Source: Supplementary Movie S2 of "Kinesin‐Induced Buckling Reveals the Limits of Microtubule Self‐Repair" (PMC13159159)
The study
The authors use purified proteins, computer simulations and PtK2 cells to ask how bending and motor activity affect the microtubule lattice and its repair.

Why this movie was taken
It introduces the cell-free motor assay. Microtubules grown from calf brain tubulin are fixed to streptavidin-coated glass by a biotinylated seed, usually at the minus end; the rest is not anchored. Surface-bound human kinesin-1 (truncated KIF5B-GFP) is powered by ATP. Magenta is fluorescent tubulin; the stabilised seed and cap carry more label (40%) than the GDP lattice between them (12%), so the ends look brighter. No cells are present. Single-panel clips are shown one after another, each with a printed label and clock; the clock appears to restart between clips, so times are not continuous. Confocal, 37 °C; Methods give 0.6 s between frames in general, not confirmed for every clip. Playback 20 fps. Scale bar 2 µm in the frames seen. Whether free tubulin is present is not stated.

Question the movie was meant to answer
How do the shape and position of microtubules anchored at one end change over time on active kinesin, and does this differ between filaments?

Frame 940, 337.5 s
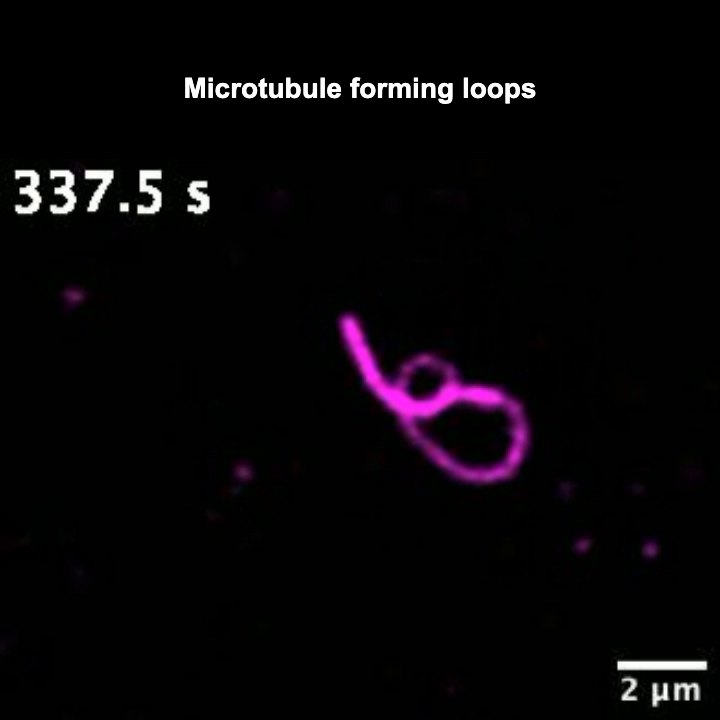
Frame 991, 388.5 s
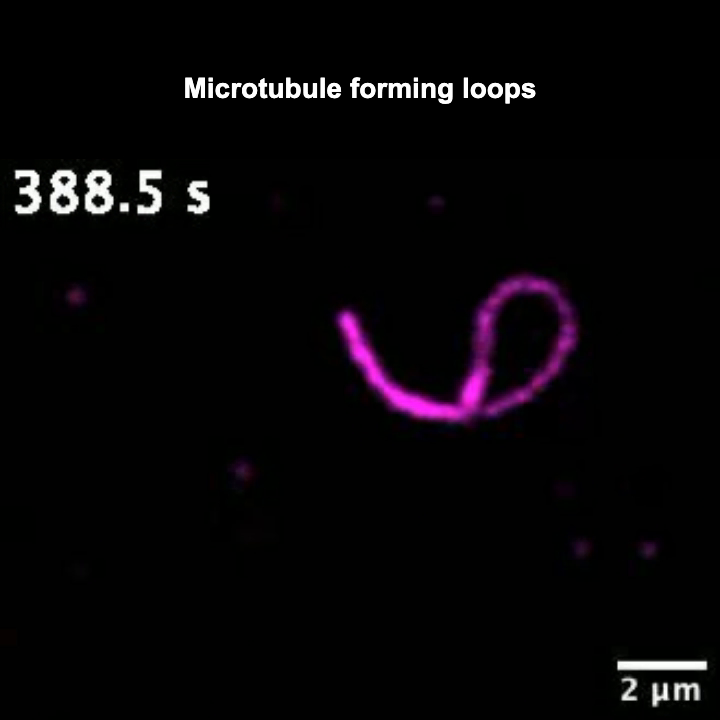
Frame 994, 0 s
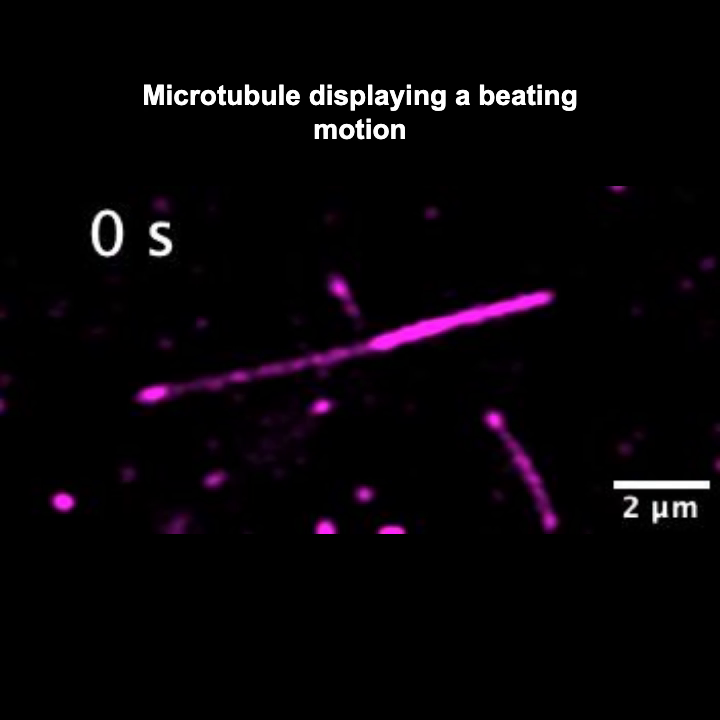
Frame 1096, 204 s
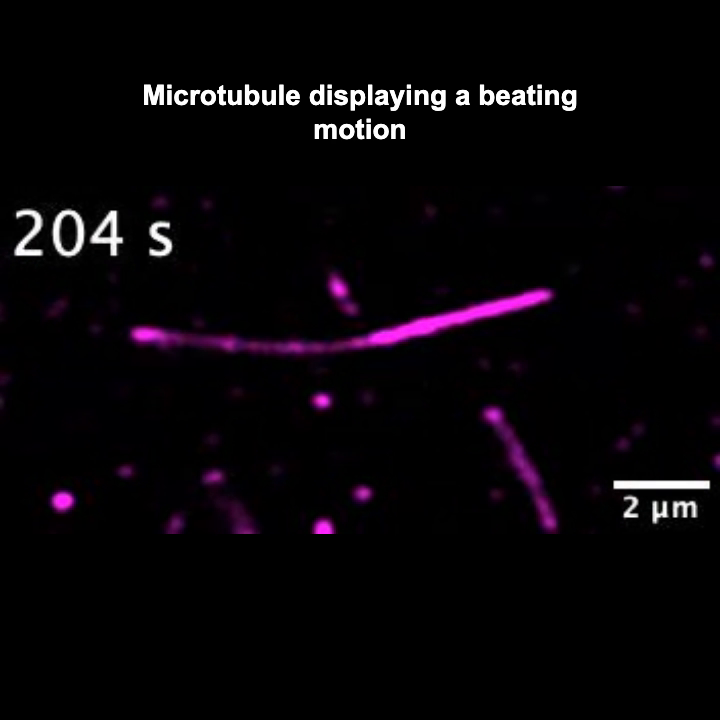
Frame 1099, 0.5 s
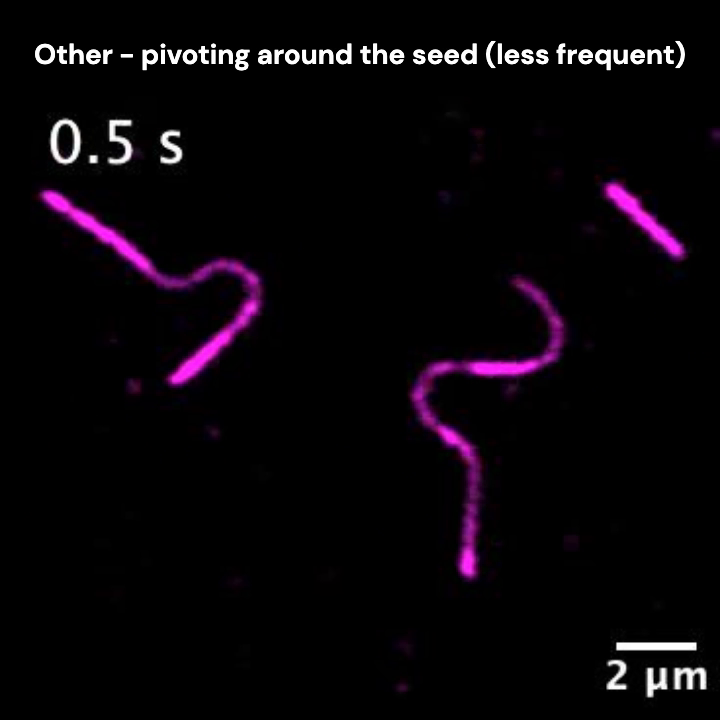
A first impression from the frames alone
A self-crossing ring vanishes within one 3 s step while the cap tip stays put, possibly converting loop to twist. The frames show two loops at 373.5 s and none of the small ring by 376.5 s, although the cap's outer tip hardly moves. Removing a ring without pulling an end through it requires either that the seed spins back almost a full turn in the plane, or that the filament pops out of the plane. For an elastic rod whose ends cannot spin about their axes, losing such a crossing by out-of-plane popping must put about one turn of twist into the filament. Microtubules are torsionally stiff, so that twist would have to escape through the seed's bonds or through motors gripping the cap. Kinesin driving a supertwisted lattice can also add axial torque. Torsional release is therefore a possible, unexamined load on the lattice; the movie does not resolve which route was taken.

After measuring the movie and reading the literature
Wound-up microtubule springs back one full turn
In one event, a microtubule held at both ends was slowly wound by motors into a double loop as its short end swivelled, and then lost about one full turn between two consecutive frames; whether it swung back flat or popped up and twisted was not measured.

The test that would settle the twist claim could not be run: the movie carries no axial marker or height signal, and its steps are 3 s. What follows is one event in one filament, with 0 repeats in 5 other movies, most of which could not show one.

In the looping clip a microtubule about 11 um long lies between two bright pieces. The short piece's tip stays within 0.3 um of one spot; the long piece roams for about 250 s until its tip is caught. Both ends are then held while kinesin keeps pushing.

The reported event is real. At 373.5 s there is a small ring and a larger loop; at 376.5 s there is one open bend. Traced tangent rotation falls from 639 to 279 degrees, about one turn, with contour length 11.0 versus 11.5 um and both tips in place. Brightness does not change. The path through the overlap was chosen by hand.

The turn went in slowly. From frame 880 to 967 winding climbs from 301 to 635 degrees while the short end's direction turns about 340 degrees around its tip. That end behaves as a swivel, so the turn was gained without any need for twist, and swivelling back would lose it. A planar, twist-free rod started from the traced shape unwinds by itself to a plateau near 300 degrees, near the observed 279-309. This shows that twist is not required. It does not show which end turned: with the seed direction locked the rod also unwinds, by turning the long piece, and its final shape is closer to the observed one (0.45 against 1.44 um). That counts against my preferred route and I have lowered it to about one in two.

The out-of-plane route stays open at about one in three. One turn of twist would cost about 5,400 kT, less than the bending released. The torque, about 7,000 pN nm, should be shed quickly by axial spinning; this is inference. Elastic recoil is far faster than 3 s, so speed decides nothing.

Fig 2e shows this filament but stops before release. The text returned nothing on twist or torque here, and the simulation is two-dimensional with its first angle fixed. I did not open Figs 1, 3, 4, 6, 7 or the supplementary figure pages as images. Two side points: the Fig 2e arrow marks as seed the piece that moves freely earlier, and the figure's clock runs roughly twice the movie's. The nearest paper opened, PMC7244531, already shows loop-twist exchange in microtubules held at both ends. What is left is a single recorded slow wind-up and sudden release, modestly interesting, with torsional load untested.

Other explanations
(1) Out-of-plane pop with about one turn passed into twist or axial end rotation: about 33%. For: end directions before and after agree within the tracing; one turn over 11.3 um costs about 5,400 kT (assuming Lp 4 mm, C = EI/1.3), less than the roughly 18,000-31,000 kT of bending released (27,000-40,000 before, smoothing-dependent, about 9,000 after). Against lasting twist: torque about 7,000 pN nm, roughly 560 pN at 12.5 nm radius, should be shed by axial spinning (inference). No defocused or half-popped frame was seen, but at 3 s none would be expected. (2) In plane, by the long piece turning about 360 deg around its caught tip: about 12%; its modelled end shape is the nearer one; the first reader did not list it. (3) Brief detachment and rebinding of an end: about 3%; tips agree within about 0.2 um. (4) Splice, second filament or wrong tracing: about 2%; length conserved, clock continuous.

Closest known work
Nearest: PMC7244531 (opened, passages): kinesin-14 torque twists microtubules held at both ends into loops, then double helices of up to eight turns. Same: loop-twist exchange with held ends. Differs: slow, torque-driven and in the opposite direction. PMC12056559 (opened, passages): simulated filament with one end pinned in position but free in direction spirals and beats; same swivel boundary, no ring loss in the passages read. PMC4569553 (opened, passages): microtubules rotate axially on kinesin-1 with 8.4 um pitch. PMC11483626 (opened, passages): tracking of self-crossing clamped microtubules on dynein. PMC13159159 is the source. Left as new: one recorded sudden loss of about one turn after a visible slow wind-up in a doubly held microtubule; no new mechanism. Older non-open work on loops in gliding assays and actin superhelices was not reached.

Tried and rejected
Splice, brightness loss, defocus or half-popped frame at the step: none seen. Wrong tracing: length conserved within 5%, but waypoints were manual and unblinded; the 928 trace failed and was discarded. Planar rod with free and with direction-locked seed: both unwind, so the model cannot say which end turns; locked fits the final shape better (0.45 vs 1.44 um for 979; 0.66 vs 1.48 um for 982), which counts against the preferred swivel. A first run of the free model was unwinding but unconverged at 508 deg with the seed back 149 deg. No 3D rod with twist was simulated. Faster coil in s003 (51.6-80.4 s) changes progressively with other filaments crossing and a marked site, not a comparable release.

